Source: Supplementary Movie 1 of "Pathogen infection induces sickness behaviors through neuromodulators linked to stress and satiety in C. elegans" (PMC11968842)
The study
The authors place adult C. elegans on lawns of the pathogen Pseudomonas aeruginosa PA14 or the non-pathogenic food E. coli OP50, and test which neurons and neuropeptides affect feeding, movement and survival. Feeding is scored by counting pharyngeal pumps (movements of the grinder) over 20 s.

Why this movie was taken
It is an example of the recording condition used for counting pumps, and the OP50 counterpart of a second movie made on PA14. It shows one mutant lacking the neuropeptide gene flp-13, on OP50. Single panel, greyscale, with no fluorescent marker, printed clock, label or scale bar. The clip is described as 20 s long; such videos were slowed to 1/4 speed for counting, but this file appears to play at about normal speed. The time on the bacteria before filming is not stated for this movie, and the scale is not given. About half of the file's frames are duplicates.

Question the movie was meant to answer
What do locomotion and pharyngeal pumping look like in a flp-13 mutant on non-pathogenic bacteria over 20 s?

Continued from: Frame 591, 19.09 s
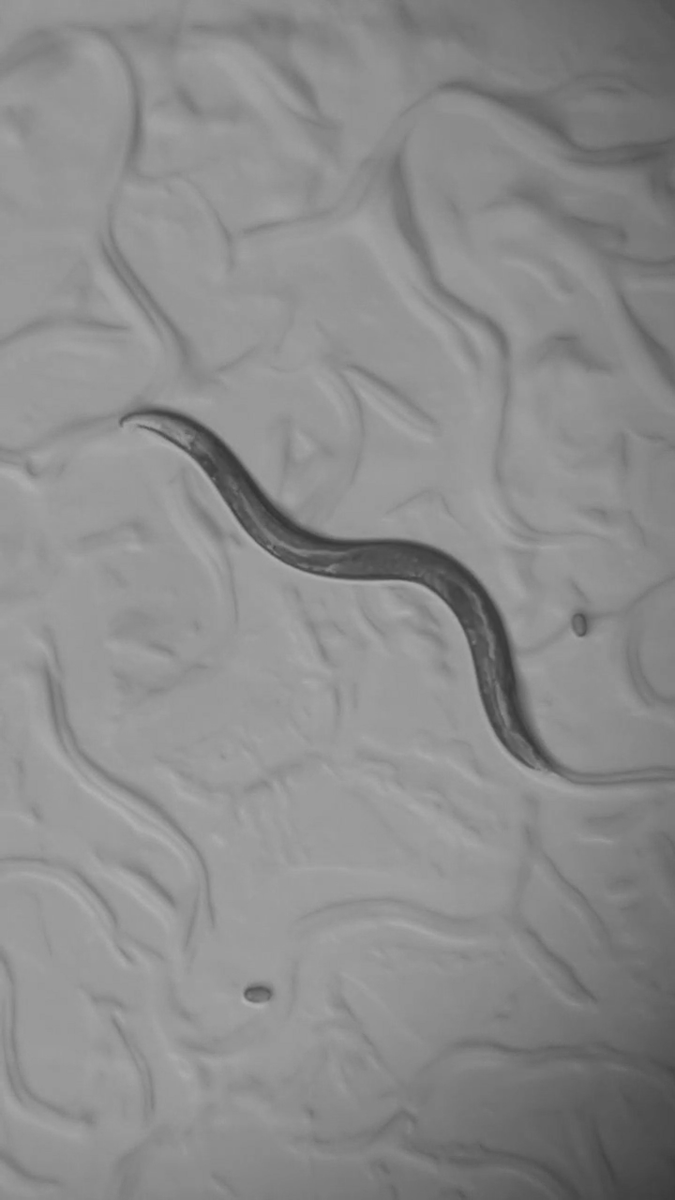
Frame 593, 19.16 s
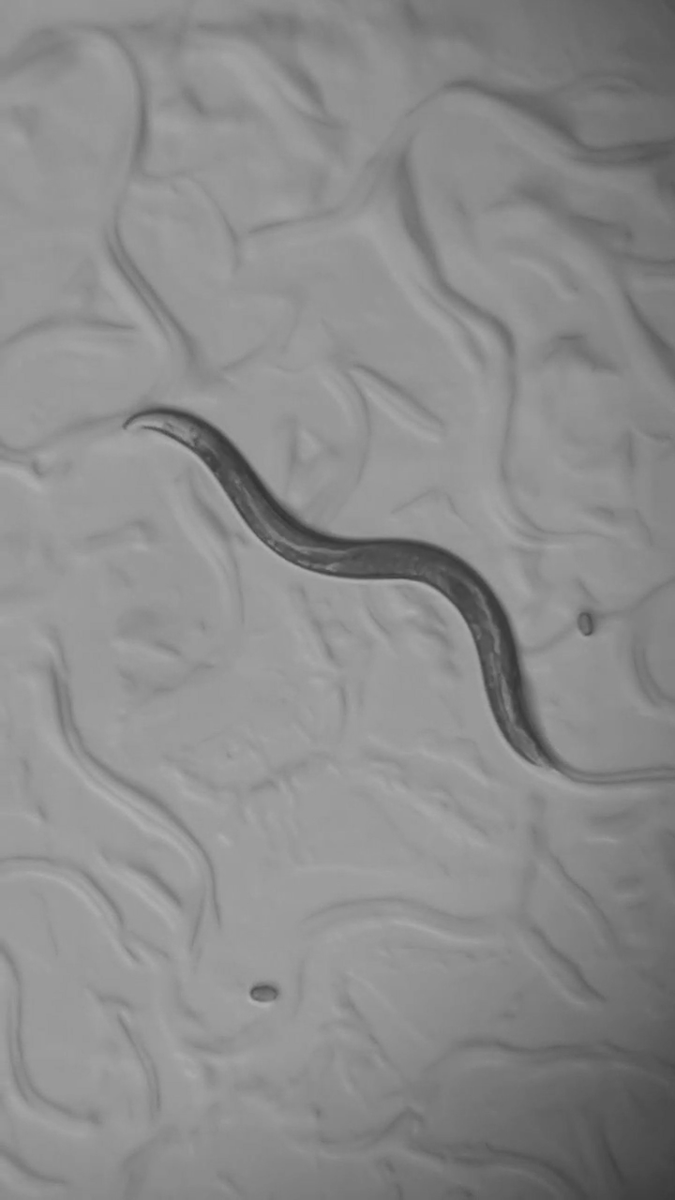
The worm keeps crawling forward into its new bend, with no pause or reversal. Relative to the stationary eggs, the pharynx–intestine boundary, the pale internal marks at midbody and the tail all move headward by just under 1% of body length in 0.07 s. They move together while the large bends hold their place on the agar, so the trunk is still threading through its own curve. The implied pace, near 11% of body length per second, is about twice the creep in the last note. Front, middle and rear of the trunk agree, so B-type motor neuron drive has probably risen, at least for the moment.

The nose shifts by about 1% of body length, mostly toward the inner side of its hook, which the head keeps. Muscles on that side are probably still contracting. This is consistent with the new body bend suggested earlier, but is too brief to exclude a foraging swing superimposed on it. The interval is also shorter than half a grinder stroke.

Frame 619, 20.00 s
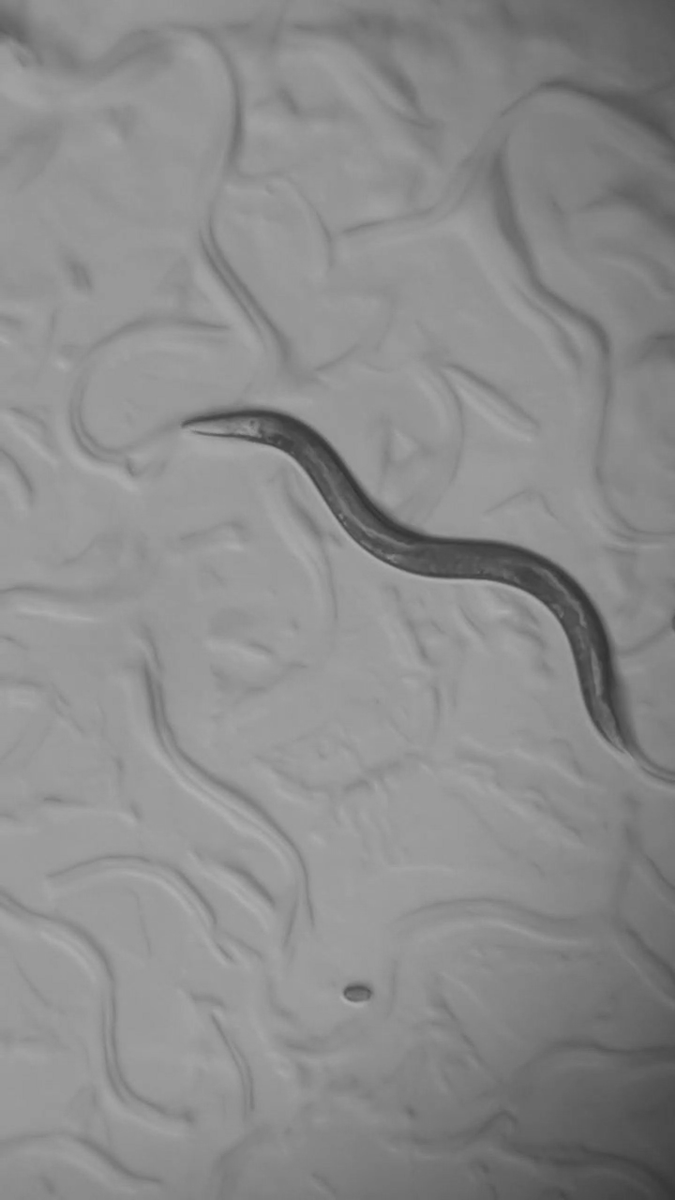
The worm ends the clip creeping forward, with its new body bend now spread beyond the head. Relative to the stationary egg, the pharynx–intestine boundary advances by roughly 4–5% of body length in 0.84 s and the tail by slightly less. That is about a third of the fastest run's pace, so the acceleration in the last note was not sustained. The bend stays fixed on the agar as the pharynx slides out of it and the front of the intestine enters, as expected if B-type motor neurons pass it tailward. Ahead of it, the nose unhooks outward by 19.45 s, dips inward near 19.71 s and straightens again, another foraging swing.

Over 20 s this flp-13 mutant thus alternated runs, two reversals and pauses while its head kept searching. Its grinder kept rocking near 6 times per second, about 100 strokes from 3.3 s to the end. Published rates on food are 200–300 per minute (PMC11427329), so this is brisk, though the figure depends on the clip playing at true speed. The worm was neither quiescent nor off its food on OP50, but one animal without a wild-type comparison cannot show what flp-13 contributes.

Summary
Two motor systems run in this flp-13 mutant: body-wall muscle bends the trunk for crawling, and the pharynx pumps bacteria into the gut. After a short, fast reversal (0–0.7 s) and a moment's stop, the worm crept, then ran forward, its bends staying nearly fixed on the agar while the body threaded through them, so bending became thrust. It almost stopped from about 4.0 to 6.2 s, reversed more gently until roughly 7.3 s, paused, then curled into a U by 9 s. From 10.3 s an opposite neck bend turned the U into an S. It briefly regained full speed near 12 s, stalled around 12.5–13.3 s, launched another bend by 14.56 s, and mostly crept until 20 s. Known circuits suggest AVA and A-type motor neurons drove the reversals, and AVB and B-type neurons forward travel. The nose made quick searching swings throughout. Meanwhile the grinder rocked near 6 times per second, in runs, pauses and the second reversal alike.

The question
The movie answers the question for this one animal. Locomotion is active on OP50: uneven forward runs, pauses and two short reversals, with continual head movement. The near-standstill at 5.83 s, U-shaped turn at 9.64 s, new head bend at 14.56 s and that bend's spread by 20.00 s show this range. Pumping is continuous: the grinder, a dark spot in the terminal bulb, shifts back and forth by about 0.3% of body length near 6 times per second, roughly 100 strokes from 3.3 s to the end, or about 120 if the rate held for all 20 s. It is clearest at 12–16.5 s and cannot be followed in the first reversal, when the field moves. The rate is above the published 200–300 per minute on food (PMC11427329). It assumes that the clip plays at true speed, and each stroke spans only two or three distinct frames. One animal without wild-type or PA14 comparison cannot reveal flp-13's effect.

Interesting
1. The grinder's rhythm hardly changes while the trunk runs, stalls or backs up (4.5–7.3 and 12–16.5 s). Over these seconds the pharyngeal pacemaker seems independent of the crawling circuit, although prolonged silencing of body-wall muscle slows pumping in other work (PMC5760098). Confidence is good for the steady rhythm and low for full independence. Imaging MC and AVA calcium together would test it.

2. The head swings while the trunk rests (5.0–6.2 and 16.50–16.57 s), and only some swings become body bends (13.7–14.6 and 19.1–20.0 s). Head circuits may search independently, with recruitment of neck and trunk gating a turn. The dissociation is fairly certain; the mechanism is not. Tracking curvature while imaging SMD and B-type neurons would test it.

3. The turn after the reversal (7.8–9.6 s) appears dorsal, because the probable vulva lies on the outside of the U. Ventral omega turns mostly follow long reversals, whereas short ones usually end in shallow bends (PMC3614513), so a dorsal bend here need not be unusual. Confidence is moderate for the side and low for any bias. Scoring many turns in mutants and wild type would test it.

